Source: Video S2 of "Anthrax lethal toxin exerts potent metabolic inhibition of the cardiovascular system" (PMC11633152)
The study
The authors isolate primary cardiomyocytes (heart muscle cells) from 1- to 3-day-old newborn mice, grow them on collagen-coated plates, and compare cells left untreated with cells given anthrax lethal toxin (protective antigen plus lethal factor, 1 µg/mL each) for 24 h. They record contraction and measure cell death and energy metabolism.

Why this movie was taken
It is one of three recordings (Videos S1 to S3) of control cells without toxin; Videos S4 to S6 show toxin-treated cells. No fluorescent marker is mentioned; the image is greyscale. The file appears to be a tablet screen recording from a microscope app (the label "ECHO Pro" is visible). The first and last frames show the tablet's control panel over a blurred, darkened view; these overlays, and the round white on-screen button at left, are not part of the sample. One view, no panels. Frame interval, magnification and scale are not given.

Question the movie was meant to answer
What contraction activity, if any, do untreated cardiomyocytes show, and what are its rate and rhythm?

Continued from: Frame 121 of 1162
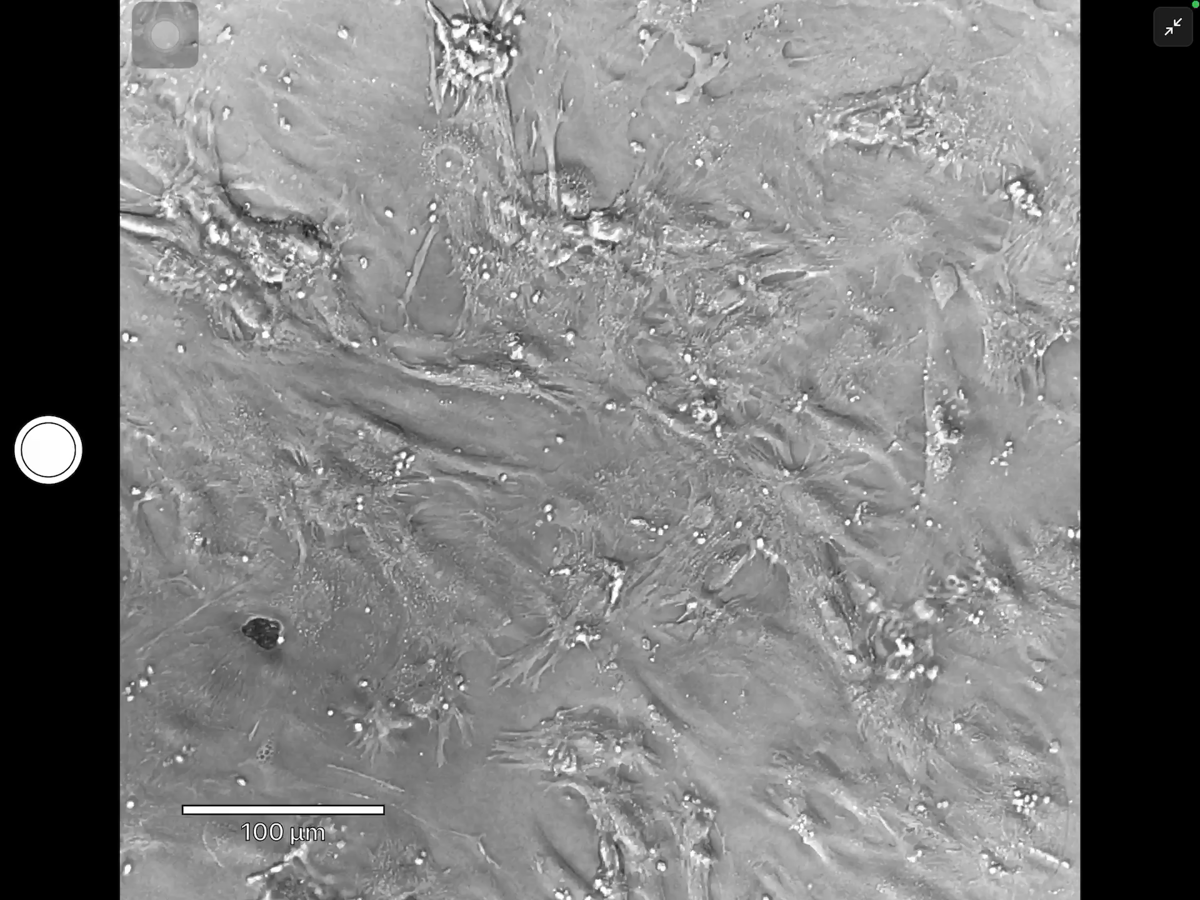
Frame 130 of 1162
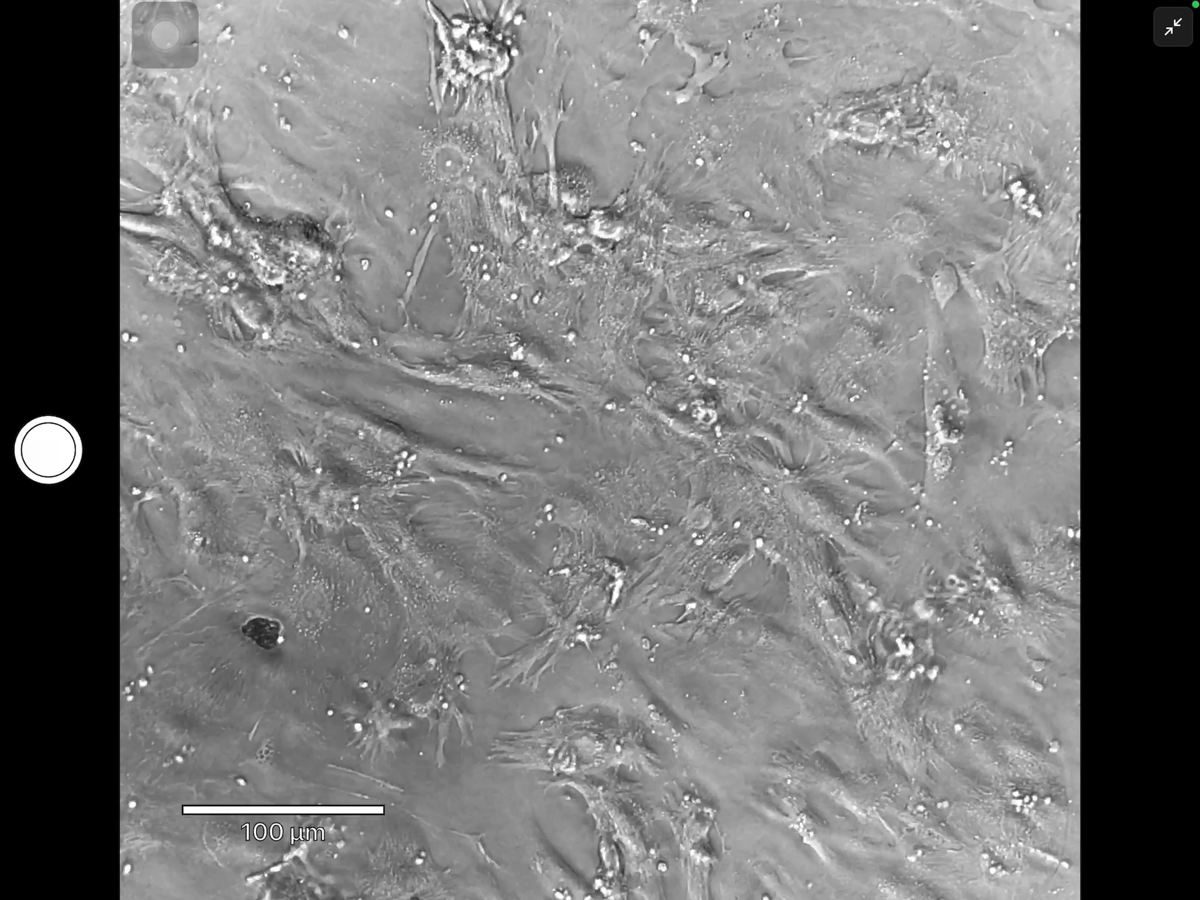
The heart muscle cells relax. The left clump, the cells beneath the straight process, the granular group and the upper-right clump release together over about eight frames and are back in their resting form by the end. The broader dark rim and altered granules at the inner end of the left clump are therefore the relaxed look of those raised cells, which lie lower and refract light differently once cross-bridges detach.

The release is slower than the stroke that preceded it. That order is usual for heart muscle: calcium arrives in a rapid burst but must be pumped out by SERCA and the sodium-calcium exchanger before force falls. The slender cell beside the clump and the dark body barely move, so the recoil is stored near the clumps, probably in adhesions, stretched neighbours and the myofibrils themselves. One full cycle, from rest through contraction and back to rest, has now been followed.

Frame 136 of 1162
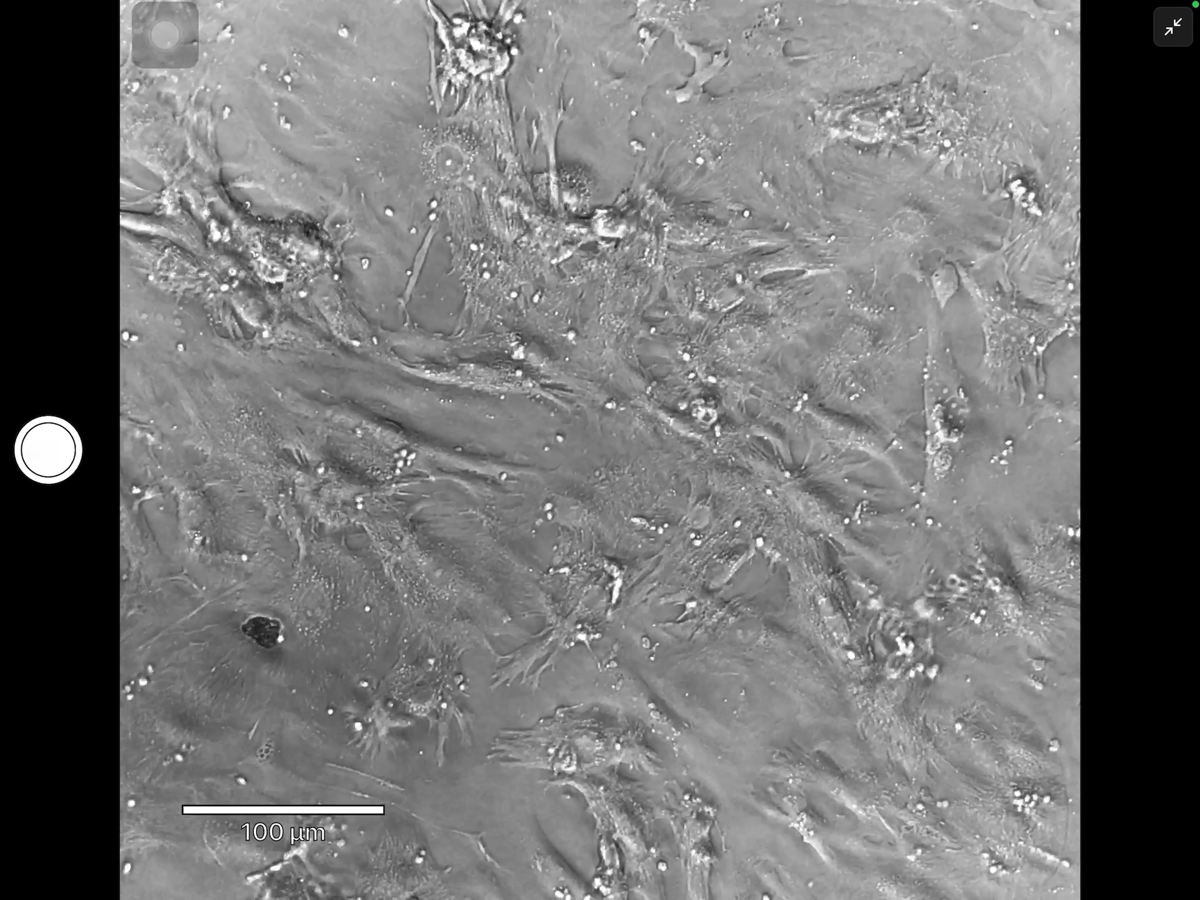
The heart muscle cells rest between beats. The cells beneath the straight process and the upper-right clump are fully relaxed through these six frames, and the left clump drifts only slightly. In other cardiomyocyte cultures this is diastole: calcium has been returned to the sarcoplasmic reticulum, few cross-bridges are attached, and the membrane of the fastest cells drifts back toward threshold.

The quick change in the left clump's dark rim and granules early in the interval is not matched elsewhere in the layer, so it is better explained by image compression or a small focus change than by a second, private beat. The slender cell, the anchored processes and the dark body hold their places. Nothing detaches or stays shortened, so the last contraction has been fully reversed.

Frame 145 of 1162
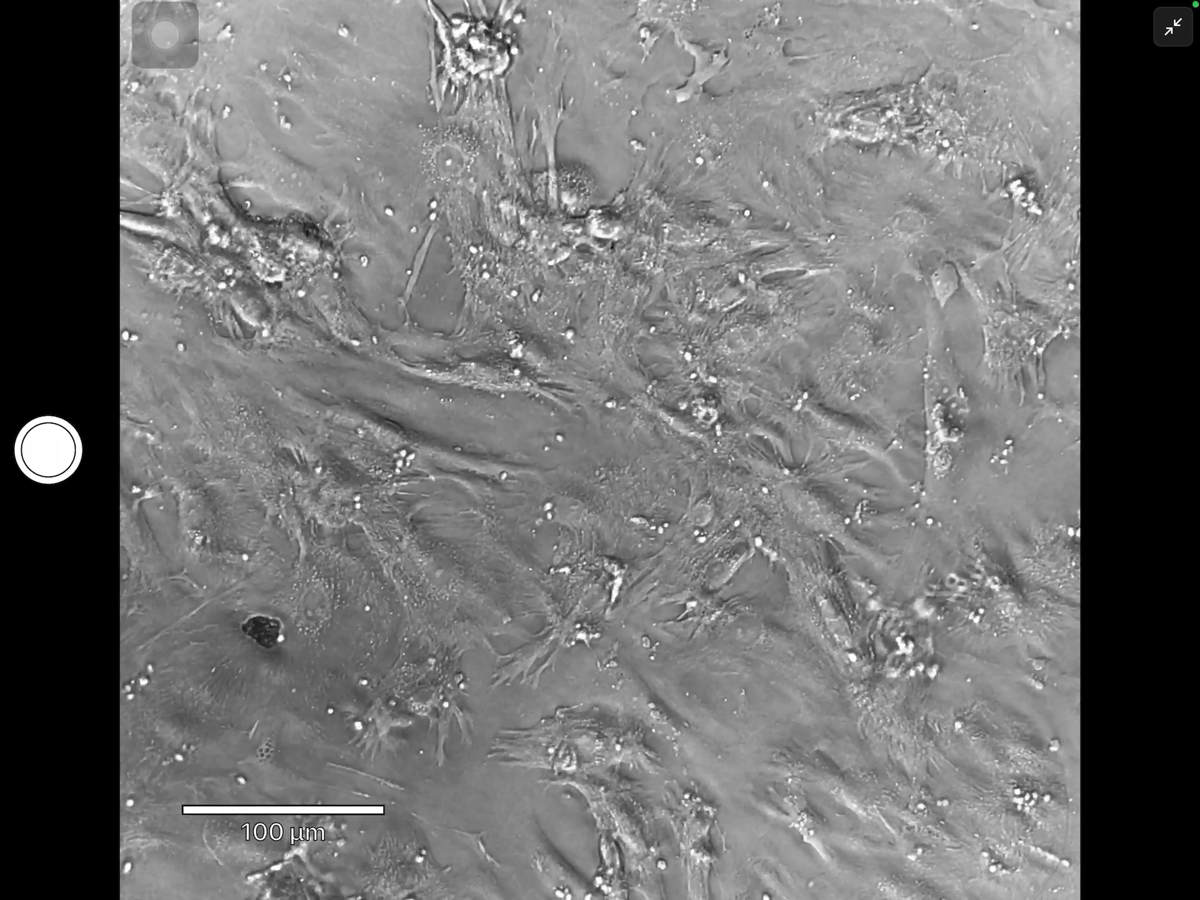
The heart muscle cells contract a second time. At about frame 139 the left clump, the bright clump beneath the long straight process, the granular group and the upper-right clump all switch to the shortened form within a frame or so, and hold it to the end. The bright clump is pulled toward the smaller cells on its left, by roughly 1 to 2 µm, while the slender cell and the dark body stay put, so cells within the clump region are drawing together rather than the dish moving.

This repeats the earlier beat at the same sites and in the same order, about 27 frames later, which makes coincidence or compression a poor explanation. Distant clumps again start together, strengthening the case for a shared impulse through gap junctions, with the thin cells between the clumps as possible bridges. Two beats do not yet show whether the rhythm is regular.

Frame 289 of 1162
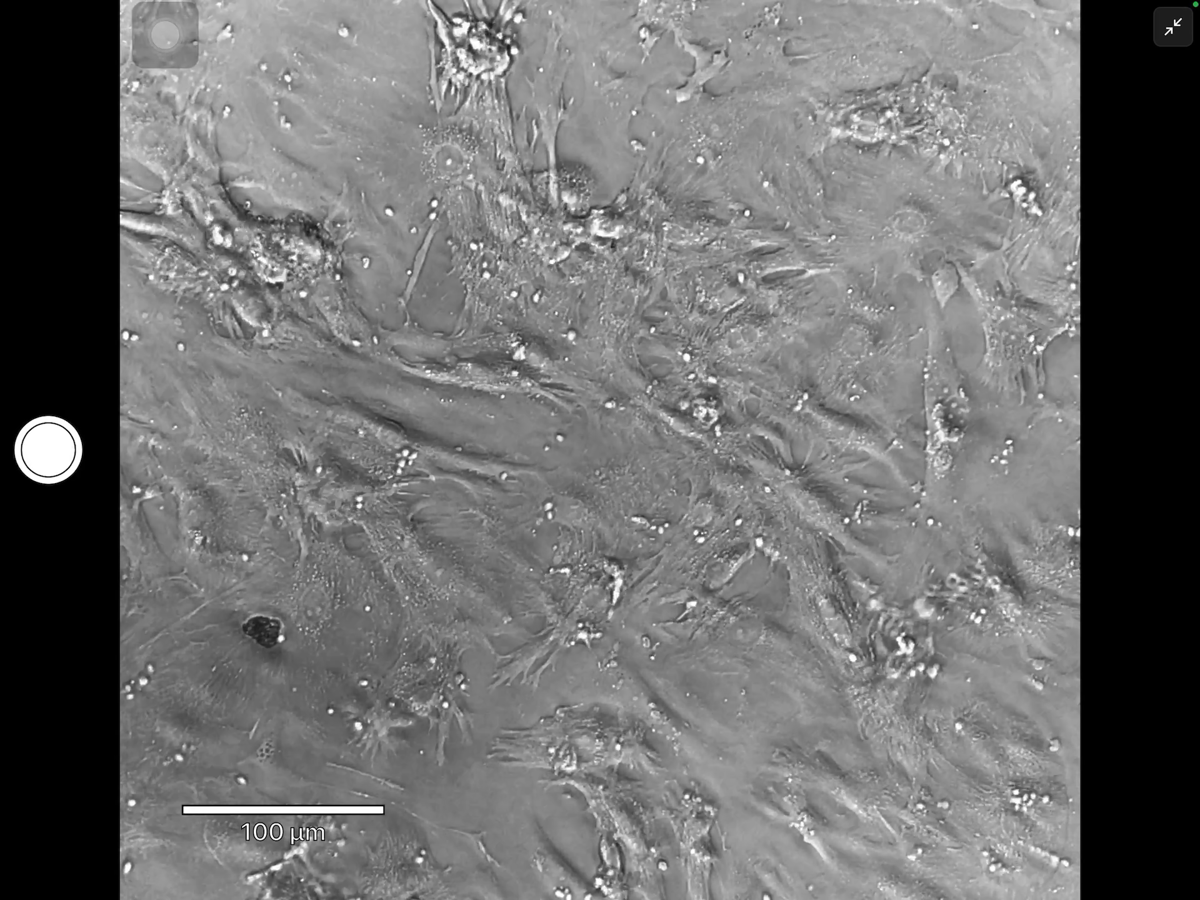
The culture now shows a clear rhythm: the cells contract and relax seven times across this interval, and the left clump, the cells beneath the straight process and the other raised groups keep the same sequence. Each beat is a quick inward pull, a short hold and a slower release. Flat cells beside the clumps are stretched as the clumps shorten and recoil afterwards, while the slender cell and the dark body barely move.

The spacing of beats changes partway. The first five contractions come 12 to 14 frames apart, the next ones 22 to 28. A true slowing would lengthen mainly the rest between beats, but here the pull and the release also take about twice as many frames. The recorder has therefore probably stored frames about twice as often for a while, and the cells have kept their pace. Spontaneous, steady firing of this kind needs pacemaking cells in the layer, which from other work can be ordinary neonatal cardiomyocytes whose membranes drift to threshold on their own.

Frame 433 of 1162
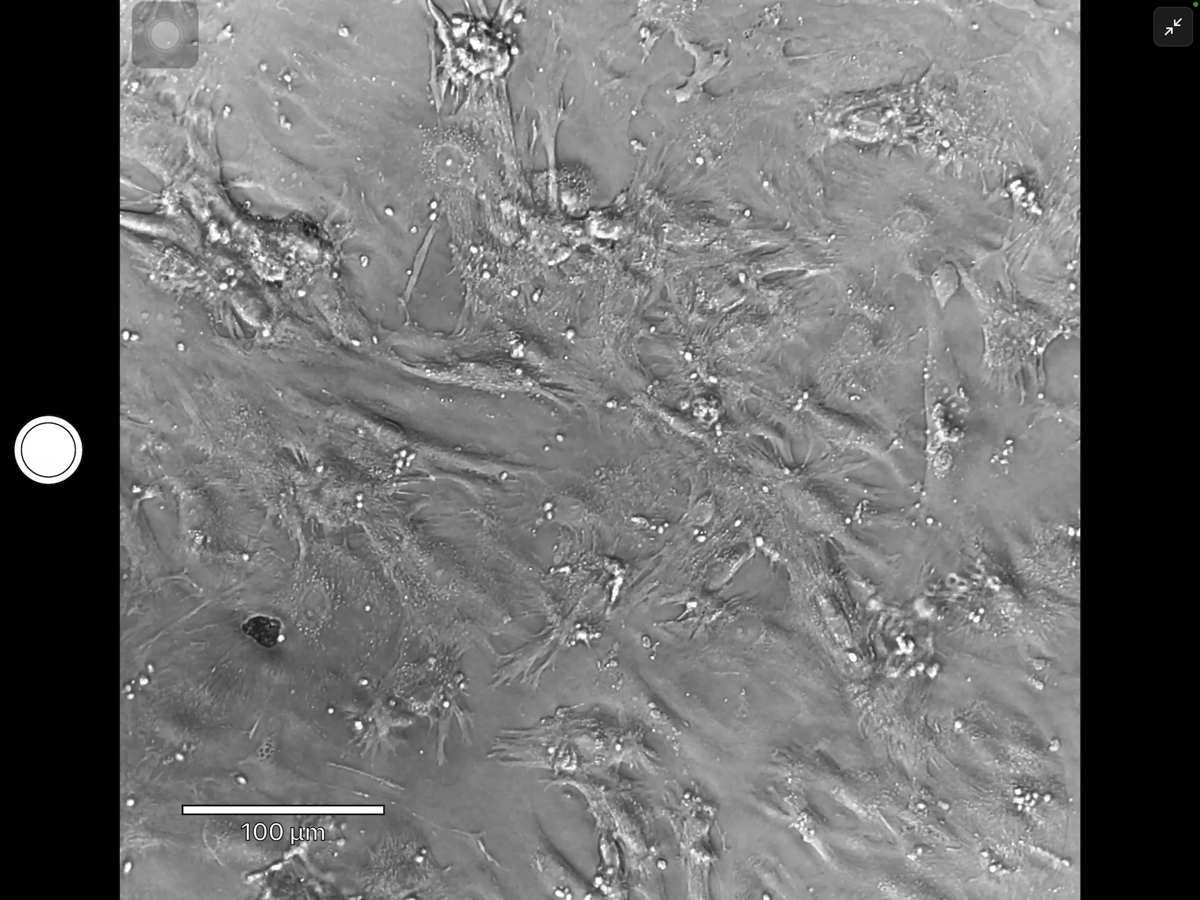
The heart muscle cells beat nine times here without a miss. The first contractions are about 26 to 28 frames apart; from about frame 346 they come every 13 to 15 frames, and the pull and release shorten in proportion, so the change again probably lies in how often frames were stored and not in the pacemaker.

The moving tissue is confined to particular places. The strongest pull, up to about 3 µm, is in the cells between the granule-ringed cell and the bright clump beneath the straight process, which draw together and stretch the flat cytoplasm above them. The left clump moves up to nearly 2 µm, the upper-right clump well under 1 µm, and the slender cell and dark body essentially not at all. These are probably patches of cardiomyocytes embedded among poorly contractile cells. Each patch returns to its resting form, so calcium is being cleared fully enough between beats to avoid contracture.

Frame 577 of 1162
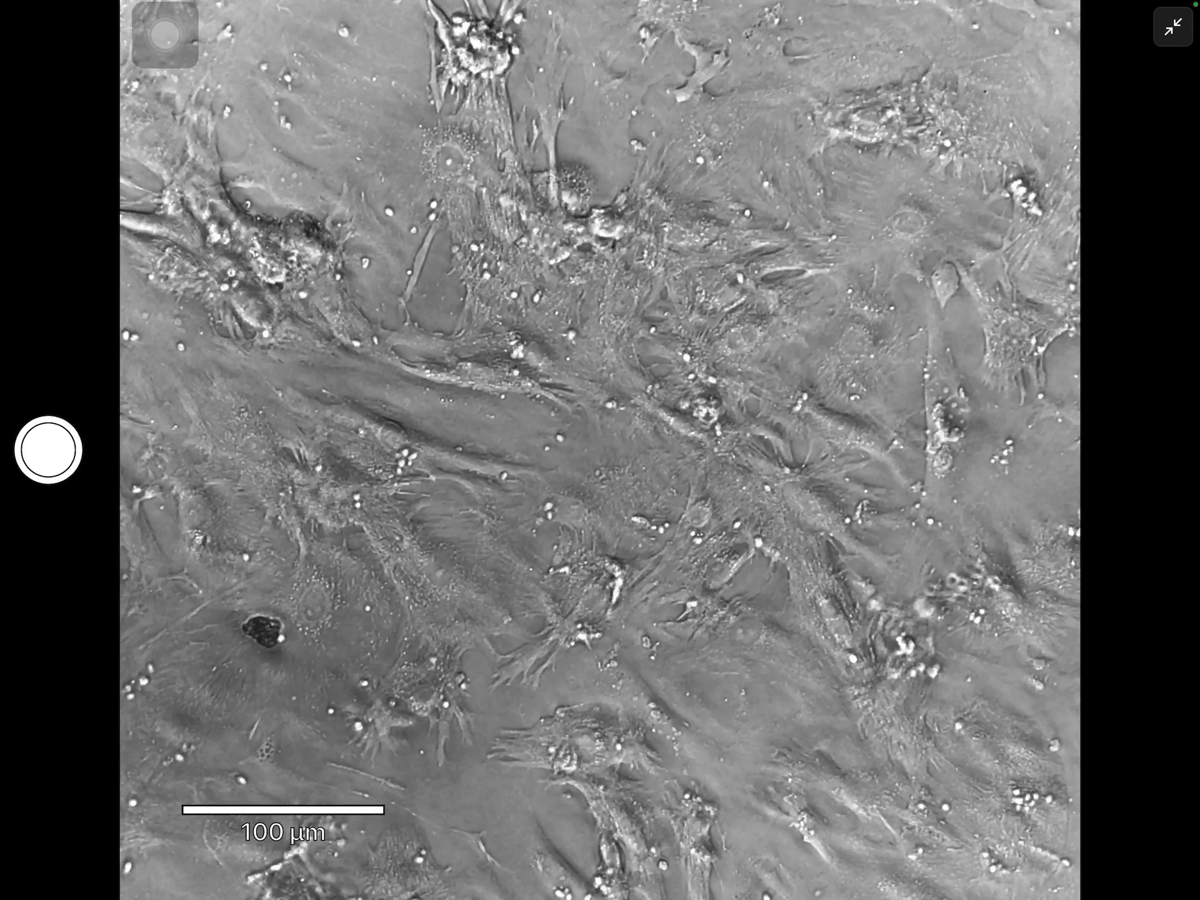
The layer beats as one unit. Ten contractions pass in this interval, 13 to 15 frames apart, and the left clump, the bright clump beneath the straight process, the granular group toward the dark body, the upper-right clump and the lower clumps all shorten in the same frame or the next. No site shows a rhythm of its own. Isolated cells with separate pacemakers would drift out of step over so many beats, so the patches are probably electrically coupled, through gap junctions between cardiomyocytes and perhaps through the thin cells that link them. In other mouse cultures, cardiomyocyte clusters that touch also adopt a common beat (PMC8178324).

Mechanical tugging between patches could help keep them in step, but the flat cells between them move very little, which makes direct pulling a weaker explanation. Any travel time of the impulse across the field is too short to see at this frame spacing.

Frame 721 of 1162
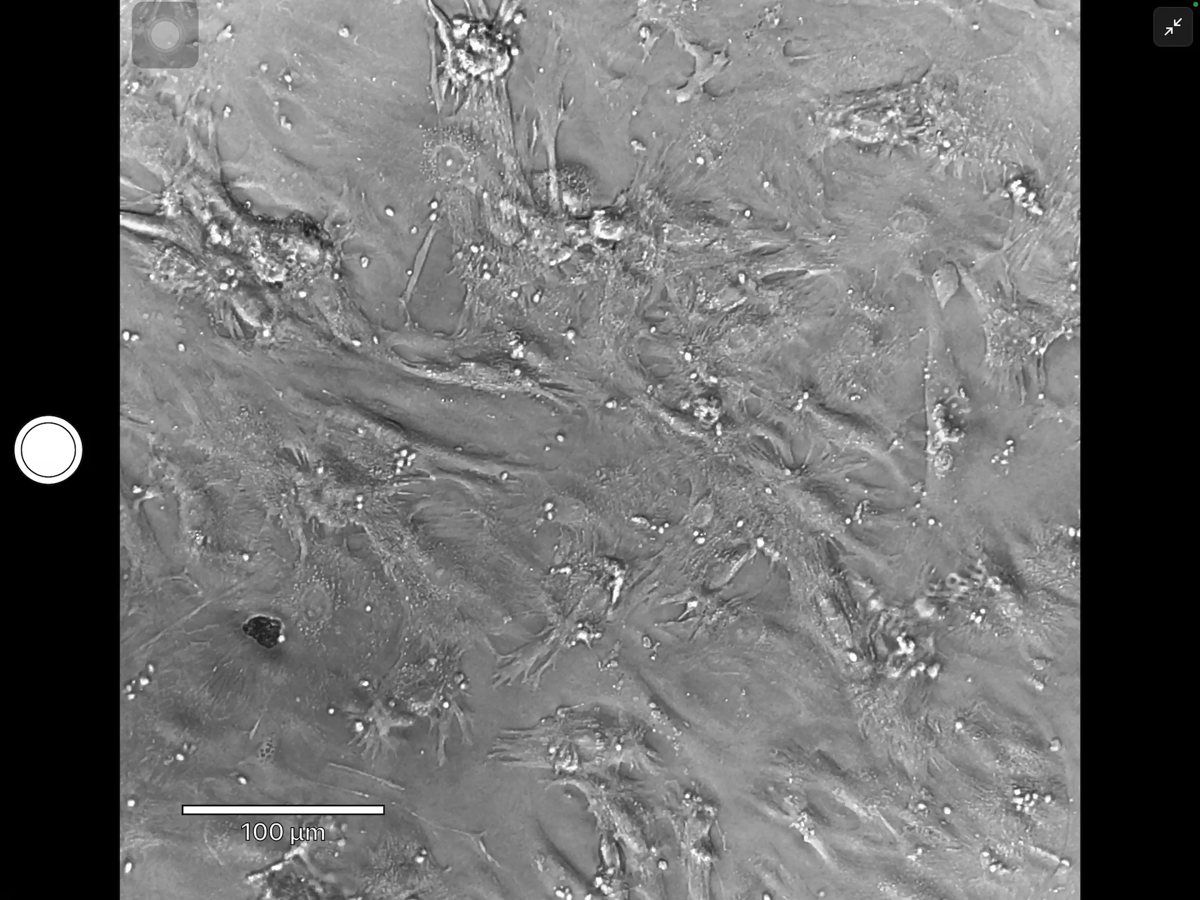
The heart muscle cells keep their regular beat, with eleven contractions in this interval, about 13 to 14 frames apart. The left clump's change from a coarse inner end to a smoother one is therefore one beat sampled at different moments, and the rounder form of the bright clump beneath the straight process belongs to the same shared cycle.

The pull takes about two frames and the release about three, and the cells spend roughly half of each cycle shortened. Such a high duty cycle leaves little time for calcium clearance, and from other work each cycle spends ATP both on cross-bridges and on SERCA. Sustaining it without a pause or a growing contracture suggests an adequate energy supply in these untreated cells, though neither calcium nor ATP is reported here. The slender cell, the flat cells and the dark body stay almost still, so the work is done against local adhesions.

